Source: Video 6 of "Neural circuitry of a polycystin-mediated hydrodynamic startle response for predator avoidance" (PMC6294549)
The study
The authors examine the startle behaviour of planktonic three-day-old (nectochaete) larvae of the marine annelid Platynereis dumerilii when the surrounding water is disturbed, and look for the sensory cells and neural circuit involved.

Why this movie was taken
Ciliated neurons that penetrate the cuticle of the head were candidate sensors. Two types were imaged together: the paired hCR1 cells (hCR1l, hCR1r) and MS1, which lies between them; each has one cilium with a collar of microvilli. A larva glued to a dish is stimulated from the front with a vibrating filament. It expresses, in all cells from injected mRNA, GCaMP6s (green, brighter when calcium rises) and membrane-targeted Palmi-tdTomato (magenta, reference signal); DIC is grey. No mutation is mentioned; mecamylamine was added in these experiments to reduce muscle contraction. Single panel, head edge at top; opening labels mark hCR1r, MS1, hCR1l and an antenna cell. The clock runs from -2.40 to 2.40 s, with zero presumably stimulus start. Most recordings were at about 4 Hz, so many movie frames may be repeats. Scale bar 10 µm.

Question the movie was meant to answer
Do the cilia and the calcium signal of hCR1 and MS1 change around the vibration stimulus, and do the cell types differ?

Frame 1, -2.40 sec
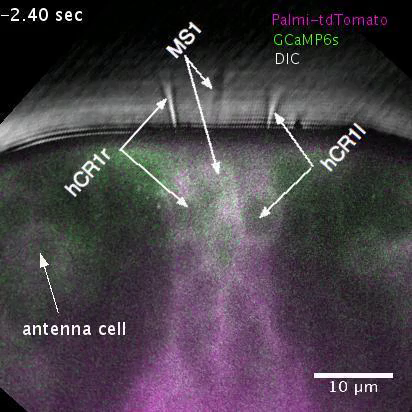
The head of this larva carries a small sensory array at its front edge: the paired hCR1 neurons flank MS1, and each sends a single cilium through the cuticle into the water. The microvillar collar around each cilium is not resolved here. In other collared mechanoreceptors, bending the cilium against such a collar probably strains the membrane and opens cation channels. The cell depolarises, and calcium enters through voltage-gated channels, which GCaMP6s would report. The filament will test whether water movement does this in hCR1, in MS1 or in both. Mecamylamine, a nicotinic receptor blocker, should limit contraction that would drag the cells out of focus.

The system is now at rest, 2.4 s before the presumed stimulus. Both hCR1 cilia stand out from the cuticle for roughly 5–6 µm, and MS1's fainter cilium projects between them. Neither hCR1 soma stands out above its surroundings in GCaMP6s, consistent with low resting calcium. MS1's region is somewhat brighter, but Palmi-tdTomato is also strong there, so this need not mean activity. Because every cell expresses the sensor, the diffuse signal beside hCR1r is probably baseline from neighbouring epidermis. Deeper, Palmi-tdTomato marks membrane-rich strands, probably neurites running toward the neuropil.

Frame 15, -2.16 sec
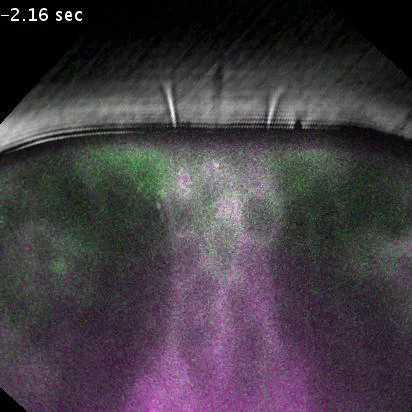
The sensory array stays at rest over this quarter of a second, about one acquisition at the stated rate. Both hCR1 cilia keep the same outward-splayed posture, and MS1's straighter cilium still projects between them, so none shows an active beat or a bend from water movement at this sampling. This fits cilia held out as passive probes, although faster beating could escape a 4 Hz recording.

Calcium in the hCR1 cells also remains low: both somata still look like dim, rounded areas in GCaMP6s, edged by Palmi-tdTomato-labelled membrane. MS1's region remains pale with both signals, giving no sign of a calcium rise, and the broad GCaMP6s signal under the cuticle on either side is steady. A small spot beside the antenna cell is brighter in GCaMP6s by roughly a sixth. In a single sample this could be noise or a brief local calcium event, and it says nothing about hCR1 or MS1. This is the unstimulated baseline.

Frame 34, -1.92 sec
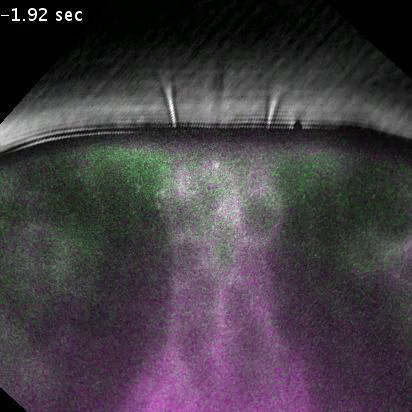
The sensory array is still at rest, and neither hCR1 nor MS1 has responded to anything over this further quarter of a second. Both hCR1 cilia keep their splayed posture from the same points on the cuticle. MS1's cilium is faint and blurred between them, too indistinct to measure a slight sway. Three samples with steady hCR1 cilia make it less likely that these are slowly beating motile cilia.

The hCR1 somata remain dim in GCaMP6s, and MS1's region shows no clear rise, so there is no sign of spontaneous calcium activity large enough to be mistaken for a later response. The small GCaMP6s spot near the antenna cell has faded into its surroundings. In other neurons GCaMP6s usually takes several hundred milliseconds or more to decay, so this quick loss favours noise over a calcium transient.

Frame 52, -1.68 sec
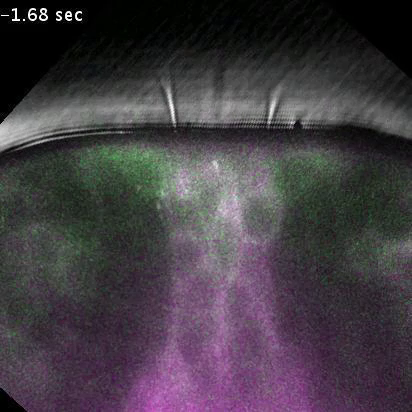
The sensory array is still in its unstimulated state, with no response in hCR1 or MS1 over this quarter of a second. Both hCR1 cilia keep their outward splay, and MS1's faint cilium still projects between them. The cilia are therefore holding their resting posture, with no bend that would load the mechanosensory machinery.

Calcium stays low in hCR1: each soma is a dim, rounded body flanking the pale MS1 region, without a GCaMP6s gain inside it. A short streak just beneath the cuticle, below MS1's cilium, is present as in the earlier samples. It is probably the apical end of MS1's dendrite near the ciliary base, though the cell cannot be traced continuously to it. The streak is pale in both GCaMP6s and Palmi-tdTomato and no brighter than before, so it marks membrane-rich structure and not local calcium entry.

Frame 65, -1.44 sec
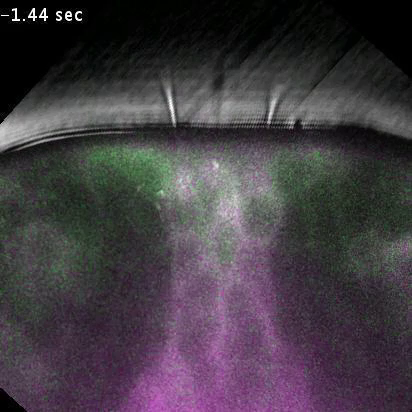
The sensory array remains at its unstimulated baseline. Both hCR1 cilia keep the same base and outward splay, adding to the evidence that they are held passively. MS1's cilium differs slightly: its outer part is darker and seems a little bowed, while the part near the cuticle is fainter. It may be less rigid than the hCR1 cilia and sway in weak residual flow, or be slowly motile, but a change in how much of it lies in focus would look the same. A thin oblique dark line beside hCR1l's cilium is unlikely to be a cilium, because it runs along the scan direction of the image.

No calcium rise accompanies this in MS1. Its pale region holds similar GCaMP6s and Palmi-tdTomato signals, and the hCR1 soma beside it stays dim. If the cilium did shift, it was not enough to raise calcium detectably. The rounded area below MS1, probably a deeper cell body, and the flanking GCaMP6s patches, probably epidermal, are also unchanged, so nothing suggests a coordinated response.

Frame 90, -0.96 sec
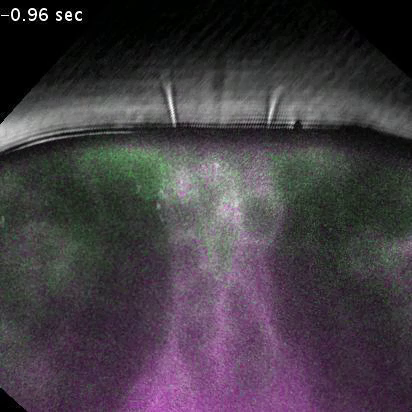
The sensory array is still unstimulated, and neither hCR1 nor MS1 responds over this half second. Both hCR1 cilia keep their bases and outward splay through every sample. MS1's cilium is faint and close to straight again, without the bowed, dark outer part seen before. The oblique dark line in the water disappeared along with that bow, so the earlier hint of sway now looks more like a passing optical change than bending or slow beating.

Calcium in both cell types stays at baseline. The hCR1 soma beside MS1 remains dim, MS1's region is as pale as before in both GCaMP6s and Palmi-tdTomato, and the area below MS1 is steady within about 2%. So far, nothing suggests that spontaneous firing in these cells would obscure a stimulus response.

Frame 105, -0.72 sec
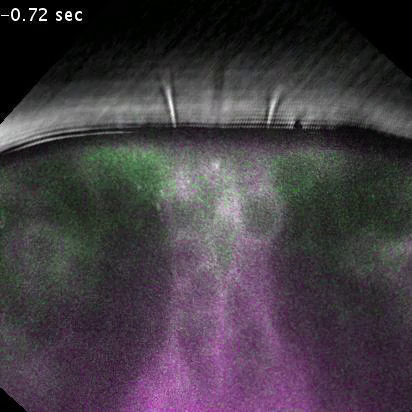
The sensory array is still at rest about 0.7 s before the presumed stimulus, with no response in hCR1 or MS1. Both hCR1 cilia keep their bases and outward splay, and MS1's faint cilium remains nearly straight between them. No visible deflection is therefore loading the mechanosensory machinery.

Calcium also stays at baseline. The hCR1 soma beside MS1 is still a dim, rounded body in GCaMP6s. The short streak under the cuticle, tentatively MS1's dendrite tip, keeps its place and remains pale in both GCaMP6s and Palmi-tdTomato, as a membrane-rich structure would, with no sign of repeated calcium entry. The area below MS1 and the flanking patches, probably epidermal, are also steady, so the whole field is quiet before the stimulus.

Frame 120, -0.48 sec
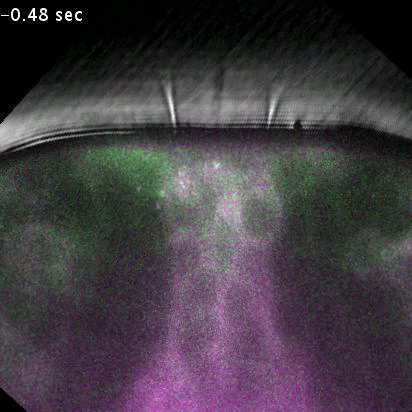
The sensory array is still at its unstimulated baseline half a second before the presumed stimulus, and neither hCR1 nor MS1 shows a response. Both hCR1 cilia keep their bases and outward splay. The outer part of MS1's cilium leans very slightly, by no more than in the other resting samples, and faint oblique streaks are visible in the water. This supports the earlier reading of a passing optical change over true bending, although weak sway cannot be excluded.

MS1's region shows no GCaMP6s gain relative to Palmi-tdTomato, and the hCR1 soma beside it stays dim. The tentative MS1 dendrite tip is still pale in both signals. The flanking GCaMP6s patches, probably epidermal, hold their level on both sides, so there is no coordinated calcium rise.

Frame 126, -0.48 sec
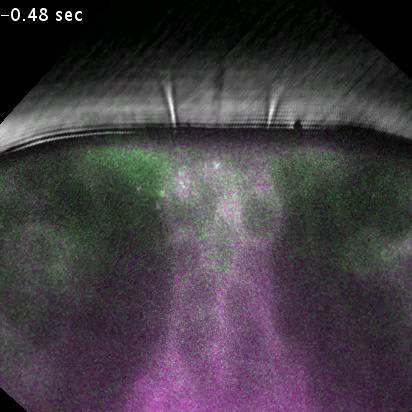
The sensory array shows nothing new here, because the clock still reads -0.48 s and the image is a repeat of the same acquisition: the hCR1 cilia, MS1's cilium, the dim hCR1 soma and the GCaMP6s pattern all match down to the fine grain. This is therefore not a further sample of rest, and it cannot count as extra evidence that the cilia are held still or that calcium in hCR1 and MS1 is steady. It also cannot settle whether the slight lean of MS1's cilium was weak sway or an optical change. At this sampling, anything the cells did before the next acquisition is simply unseen, so the baseline rests on the distinct samples already described.

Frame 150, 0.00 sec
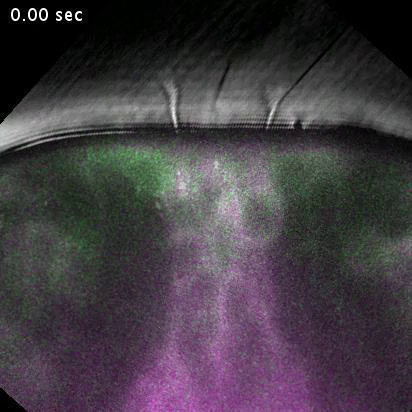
The stimulus reaches the sensory array at clock zero, and the cilia change posture while calcium has not yet followed. At -0.24 s they were still at rest. Now both hCR1 cilia keep their bases, but their outer halves bend and look jagged and doubled, probably because they moved while being scanned. The outer half of hCR1r's cilium is displaced by about 0.5 µm toward the midline. MS1's cilium is sharper and darker, and tilts toward hCR1l at about 20°, against roughly 5° at rest. Simultaneous movement of separate cells' cilia on arrival of the stimulus suggests deflection by water flow, although active ciliary movement is not excluded.

A long dark line beside the bent hCR1l cilium is unlikely to be a cilium, because it runs along the scan direction, as did the line seen at -1.44 s before any stimulus.

GCaMP6s shows no gain in the hCR1 somata or MS1's region. The bending would load the mechanosensory machinery, but channel opening, calcium entry and sensor brightening take time, so a lack of signal here does not yet mean either cell is unresponsive.

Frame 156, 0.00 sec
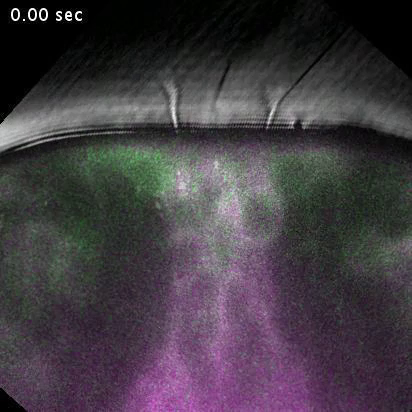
The sensory array shows nothing new here, because the clock still reads 0.00 s and the image repeats the acquisition already described. The bent outer halves of the hCR1 cilia, the tilt of MS1's cilium and the GCaMP6s pattern in and around the hCR1 somata and MS1 are all the same.

The unchanged posture therefore does not mean that the cilia are being held in a sustained bend. With one sample at stimulus onset, a brief deflection by the water, a continuing oscillation and an active ciliary movement cannot be told apart. Nor is the lack of a GCaMP6s gain a second negative result. If bending has opened channels in either cell type, calcium could be building up unseen before the next acquisition, which will be the first real test of whether hCR1 and MS1 differ.

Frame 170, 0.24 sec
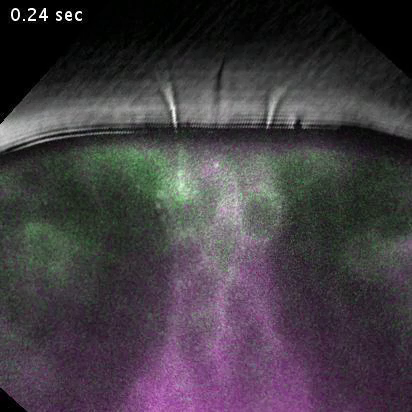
Both hCR1 neurons now respond to the stimulus with calcium entry, while MS1 does not. Under the hCR1r cilium, GCaMP6s has risen in a compact spot, with a thin streak reaching toward the ciliary base, as expected if depolarisation fills the dendrite and adjoining soma. Palmi-tdTomato there has not changed, so focus is a poor explanation. The hCR1l side gains more weakly, around a rounded area that stays dark and with its own streak toward the cuticle. That area, read earlier as the hCR1 soma, may be a nucleus excluding GCaMP6s, so its dimness was weak evidence of low calcium.

The labelled antenna cell on the hCR1r side also brightens in this same sample, again without a Palmi-tdTomato change. It is either another sensor or a target recruited within a quarter of a second.

The hCR1 cilia have returned to their outward splay, and MS1's has swung most of the way back toward upright. MS1's cilium also moved, yet its region shows no gain, suggesting that movement alone does not quickly activate it.

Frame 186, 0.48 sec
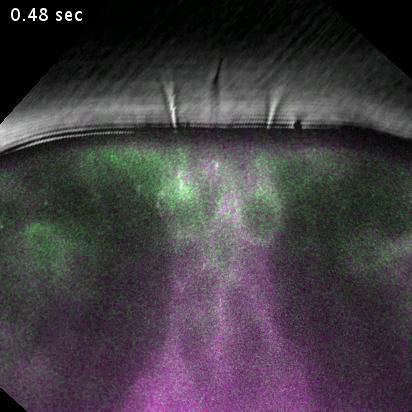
Calcium is still rising in both hCR1 neurons, and the response is now clearly bilateral, while MS1 stays near baseline. Under the hCR1r cilium the GCaMP6s spot has broadened and brightened. On the hCR1l side, GCaMP6s now forms a rim around the darker rounded centre, with a column reaching up toward the ciliary base. This supports the reading of cytoplasm around a nucleus that excludes the sensor. Both cells have gained in step, by about a third to a half over their 0.24 s rise, so hCR1l is weaker here but not visibly later.

The hCR1 cilia remain outward-splayed, though hCR1r's is slightly jagged, so small movement may continue. Their large bend has already passed, so the rise probably reflects ongoing calcium entry plus GCaMP6s's slow kinetics. MS1's cilium leans slightly toward hCR1l, far less than at onset, and its region stays pale with strong Palmi-tdTomato, strengthening the contrast between the cell types. The antenna cell also brightens further while Palmi-tdTomato stays flat, which makes refocusing unlikely and activity in this cell the better reading.

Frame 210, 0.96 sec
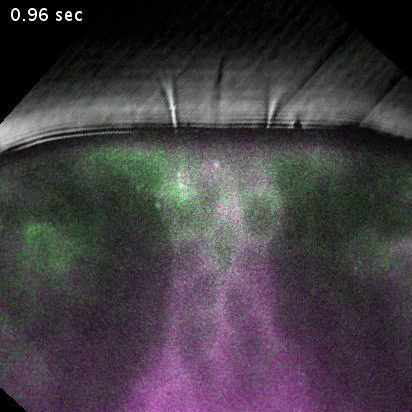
Calcium in both hCR1 neurons has stopped rising and is starting to fall, while MS1 shows at most a hint of change. GCaMP6s in both cells is still close to its highest level at 0.72 s, but by 0.96 s about 15% of the gain has gone in hCR1r and about 20% in hCR1l, whose column toward the cilium has faded. Palmi-tdTomato holds steady, so the fall fits entry having slowed after the main bend passed, with GCaMP6s decay outlasting it. The antenna cell does not fall with them and holds its full gain.

The hCR1 cilia hold their splay. MS1's cilium is close to upright at 0.72 s and leans slightly toward hCR1l at 0.96 s, within a few degrees of its resting range. GCaMP6s in MS1's region is marginally up relative to Palmi-tdTomato by 0.96 s, too little to call a response. Oblique lines have appeared beside hCR1l's cilium and farther lateral. They again follow the scan direction, which fits a scanning disturbance and not a cilium.

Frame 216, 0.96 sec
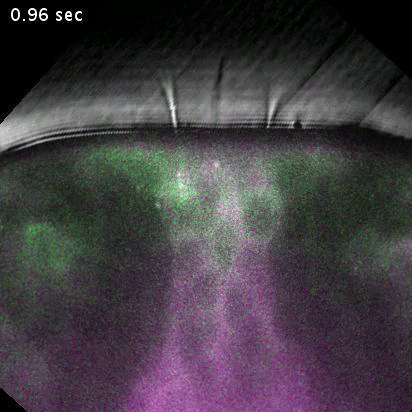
The sensory array shows nothing new here, because the clock still reads 0.96 s and the image repeats the acquisition already described. The GCaMP6s spot under the hCR1r cilium, the rim around hCR1l's probable nucleus, the antenna cell, MS1's pale region and the posture of all three cilia are unchanged.

The steady hCR1 signal is therefore not evidence of a calcium plateau, and the decline in both hCR1 cells still rests on the single step from 0.72 to 0.96 s. If calcium is being cleared after entry has slowed, GCaMP6s should keep fading in both cells while Palmi-tdTomato stays level. MS1's slight lean toward hCR1l likewise cannot be read as a held bend, and the marginal change in its region is not confirmed by a repeat of the same image.

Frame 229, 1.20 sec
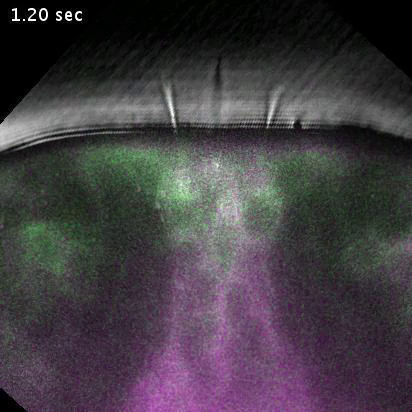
Calcium is still raised in both hCR1 neurons 1.2 s after stimulus onset, at about four fifths of the largest gain seen so far in each cell. The decline seen by 0.96 s has slowed in hCR1r and paused in hCR1l, where GCaMP6s still marks the rim and its cap facing the cilium. The antenna cell also stays close to its maximum. Palmi-tdTomato is unchanged, so these are changes in calcium signal and not in focus.

The hCR1 cilia are smooth and in their resting splay, so the raised signal does not need a continuing visible bend. It probably reflects slow calcium clearance and GCaMP6s decay, though prolonged entry is possible. MS1's cilium is upright. In the pale region where MS1 lies, GCaMP6s is now a few percent higher relative to Palmi-tdTomato than before the stimulus, just above the noise. That is far smaller than the hCR1 gain and about a second later, so it could be a weak, delayed response in MS1 or in cells deeper in the same spot.

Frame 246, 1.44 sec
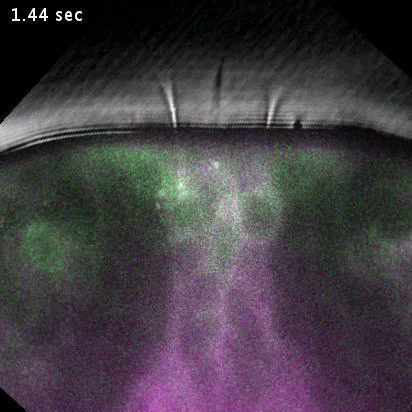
The hCR1 neurons are losing some of their raised calcium, most clearly in hCR1l. On the hCR1l side, the GCaMP6s cap facing the cilium has faded, leaving a thin, paler rim around the probable nucleus and about 60% of the cell's largest gain. Under the hCR1r cilium, the GCaMP6s signal has shrunk slightly to a little over three quarters. Loss on both sides without a matching Palmi-tdTomato change fits pumps and exchangers clearing calcium after entry has slowed, with the sensor's own decay added.

The antenna cell is still near its maximum, so it holds its signal longer than either hCR1 neuron. That could mean slower clearance or longer drive.

The hCR1 cilia keep their splay, and MS1's cilium leans slightly toward hCR1l, within its usual few degrees. GCaMP6s in MS1's region stays a few percent up relative to Palmi-tdTomato, and the tissue just below it is also slightly up, so the weak late gain is not clearly confined to MS1.

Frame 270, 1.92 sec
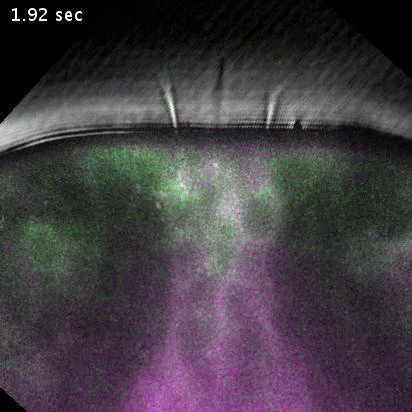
Both hCR1 neurons still hold raised calcium nearly 2 s after stimulus onset, but the gain continues to fall, to about 60% of its peak in hCR1r and half in hCR1l. The bright GCaMP6s core under the hCR1r cilium persists, and a small cap remains over hCR1l's probable nucleus. This gradual loss after the bend has ended fits slow clearance plus GCaMP6s decay. The antenna cell has now started to fall too, to nearly three quarters.

The region where MS1 lies behaves differently: its GCaMP6s has become clearly higher while hCR1's fades, by roughly 5% relative to Palmi-tdTomato after allowing for the slight drift elsewhere. The opposite direction makes scattered hCR1 light a poor explanation. MS1 itself, or cells and neurites just deeper, may be weakly recruited well after the water movement.

The hCR1 cilia keep their resting splay, so no lasting bend accompanies the calcium. MS1's cilium is upright at 1.68 s and leans slightly at 1.92 s, within its resting range. A scan-aligned oblique line crosses beside hCR1r's cilium at 1.68 s, and is again unlikely to be a cilium.

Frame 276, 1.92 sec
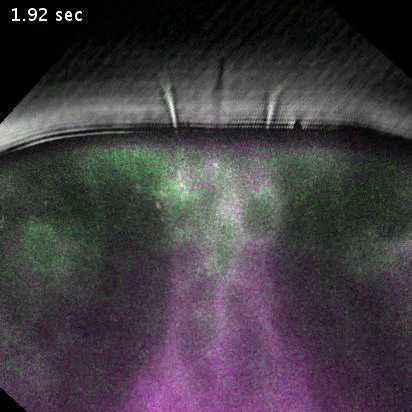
The sensory array shows nothing new here, because the clock still reads 1.92 s and the image repeats the acquisition already described. The bright GCaMP6s core under the hCR1r cilium, the cap over hCR1l's probable nucleus, the MS1 region and the posture of all three cilia are unchanged.

The persistence of the hCR1 signal is therefore not further evidence for prolonged calcium entry or for slow clearance, and MS1's slight lean cannot be read as a held bend. The contrast between the cell types rests on the distinct samples since 0.24 s: both hCR1 neurons gained GCaMP6s strongly and at once after their cilia bent, while MS1's region showed no early gain although its cilium also moved, and only a small one more than a second later. With about half a second of the clock left, the recording will probably end before hCR1 calcium can be followed back to baseline.

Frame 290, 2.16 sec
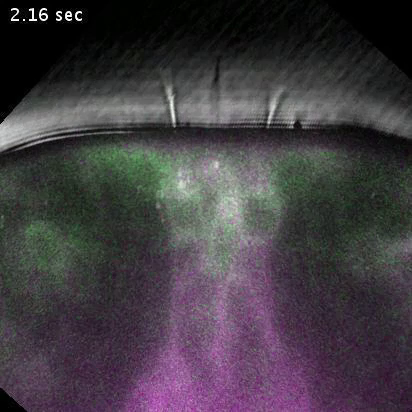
Calcium in both hCR1 neurons continues to fall, to a little under half of its peak gain, and has not returned to baseline. Under the hCR1r cilium, the GCaMP6s core has shrunk to a small spot above a rounder, dimmer area that is probably this cell's nuclear region. On the hCR1l side, the cap over the probable nucleus has weakened to a faint rim. The parallel fall in both cells, with Palmi-tdTomato in place, fits calcium clearance and GCaMP6s decay after entry has slowed. The antenna cell is falling more slowly.

The small gain in the region where MS1 lies, and in the tissue just below it, persists while hCR1 fades, so this later signal follows its own time course. It is too diffuse to assign to MS1's soma alone.

The hCR1 cilia keep their bases and splay, with only a slight kink partway along hCR1r's, far smaller than the bend at onset and followed by no visible new calcium rise so far. MS1's cilium is nearly upright.

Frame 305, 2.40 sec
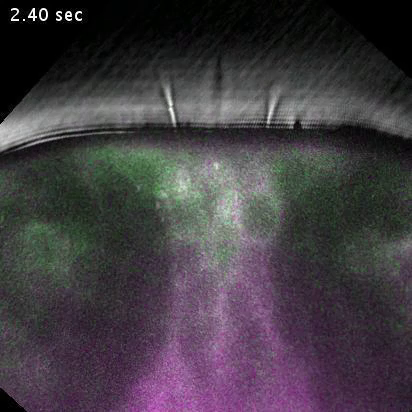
The recording ends with calcium still raised in both hCR1 neurons, at about 40% of the peak gain in hCR1r and 30% in hCR1l. The fall from 2.16 s has levelled in hCR1r, whose core keeps a GCaMP6s fringe, and continues in hCR1l, whose rim now has only faint GCaMP6s and no bright cap. The antenna cell keeps about 60% of its gain, so it outlasts both.

The small late GCaMP6s gain in MS1's region is still present, with no sign that it is falling clearly. It may be a weak secondary response of MS1 or of cells deeper in the midline, recruited through the circuit or by a slower process, but the cell cannot be resolved.

Both hCR1 cilia hold their resting splay, and MS1's is nearly upright. Across the movie, the hCR1 cilia bent at stimulus onset and calcium rose within a quarter of a second and outlasted the bend, as expected of mechanosensory neurons. MS1's cilium tilted at the same moment without a prompt rise, so the cell types differ in speed and strength of response here.

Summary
The hCR1 neurons appear to work as paired water-movement sensors: each holds a cilium out through the cuticle, and deflection is followed by calcium entry. From -2.40 to -0.24 s both hCR1 cilia kept a steady outward splay, and GCaMP6s was flat in hCR1 and MS1. At 0.00 s the outer halves of the hCR1 cilia bent and MS1's cilium tilted to about 20°, without a calcium gain. By 0.24 s the cilia had largely sprung back and GCaMP6s had risen in hCR1r and, more weakly, around hCR1l's probable nucleus, with the same time course. The signal was highest at 0.48 to 0.72 s, then fell to about 40% of its peak gain in hCR1r and 30% in hCR1l by 2.40 s. Palmi-tdTomato stayed nearly level, so focus does not explain this. The labelled antenna cell also responded from 0.24 s and fell more slowly. MS1's region had no early gain, but rose by roughly 5% late, clearly from 1.68 s. The order fits mechanically gated depolarisation followed by slow clearance and GCaMP6s decay. Other work describes collar receptors as vibration-sensing neurons that express the polycystins PKD1-1 and PKD2-1 and mediate a hydrodynamic startle (PMC12387772). Channel opening, the microvillar collar's role and behaviour were not visible here.

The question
The movie largely answers this. The cell types clearly differ in calcium: hCR1 cells gain GCaMP6s promptly and strongly relative to Palmi-tdTomato, while MS1's region shows no prompt gain and only a small one after about a second (compare -0.96 and 0.00 s with 0.24, 0.48 and 1.92 s). The cilia of both types change posture at 0.00 s, so the calcium difference is not simply a matter of which cilium moved. MS1's later leans stay close to its resting range. A companion recording in the study shows the same strong bilateral hCR1 rise, returning close to baseline by about 4 s, with no distinct MS1 cell lighting up. Sampling every 0.24 s cannot separate passive deflection from active movement, and the late midline gain cannot be assigned to MS1 with certainty.

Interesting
1. The labelled antenna cell responds. It brightens by 0.24 s, stays near its maximum until 1.44 s and keeps about 60% of its gain at 2.40 s, with Palmi-tdTomato nearly flat. Cells on both sides of the head also brighten slightly after the stimulus in the companion recording. The response is secure; whether the cell is a sensor or a target is open. Test: image it with and without hCR1 ablation.

2. MS1's region gains calcium late, while hCR1 fades, although MS1's cilium moved at onset. It could be MS1 driven through the circuit, or deeper midline cells. The delay is fairly secure in this trial; the cell's identity is not. Test: label MS1 alone and image it with hCR1 ablated or synaptic release blocked.

3. hCR1r gains more than hCR1l here, but in step. In the companion recording the two are nearly equal, so focal depth is more likely than a code for stimulus direction. Low confidence. Test: move the filament to each side in repeated trials, imaging both cells in a volume.

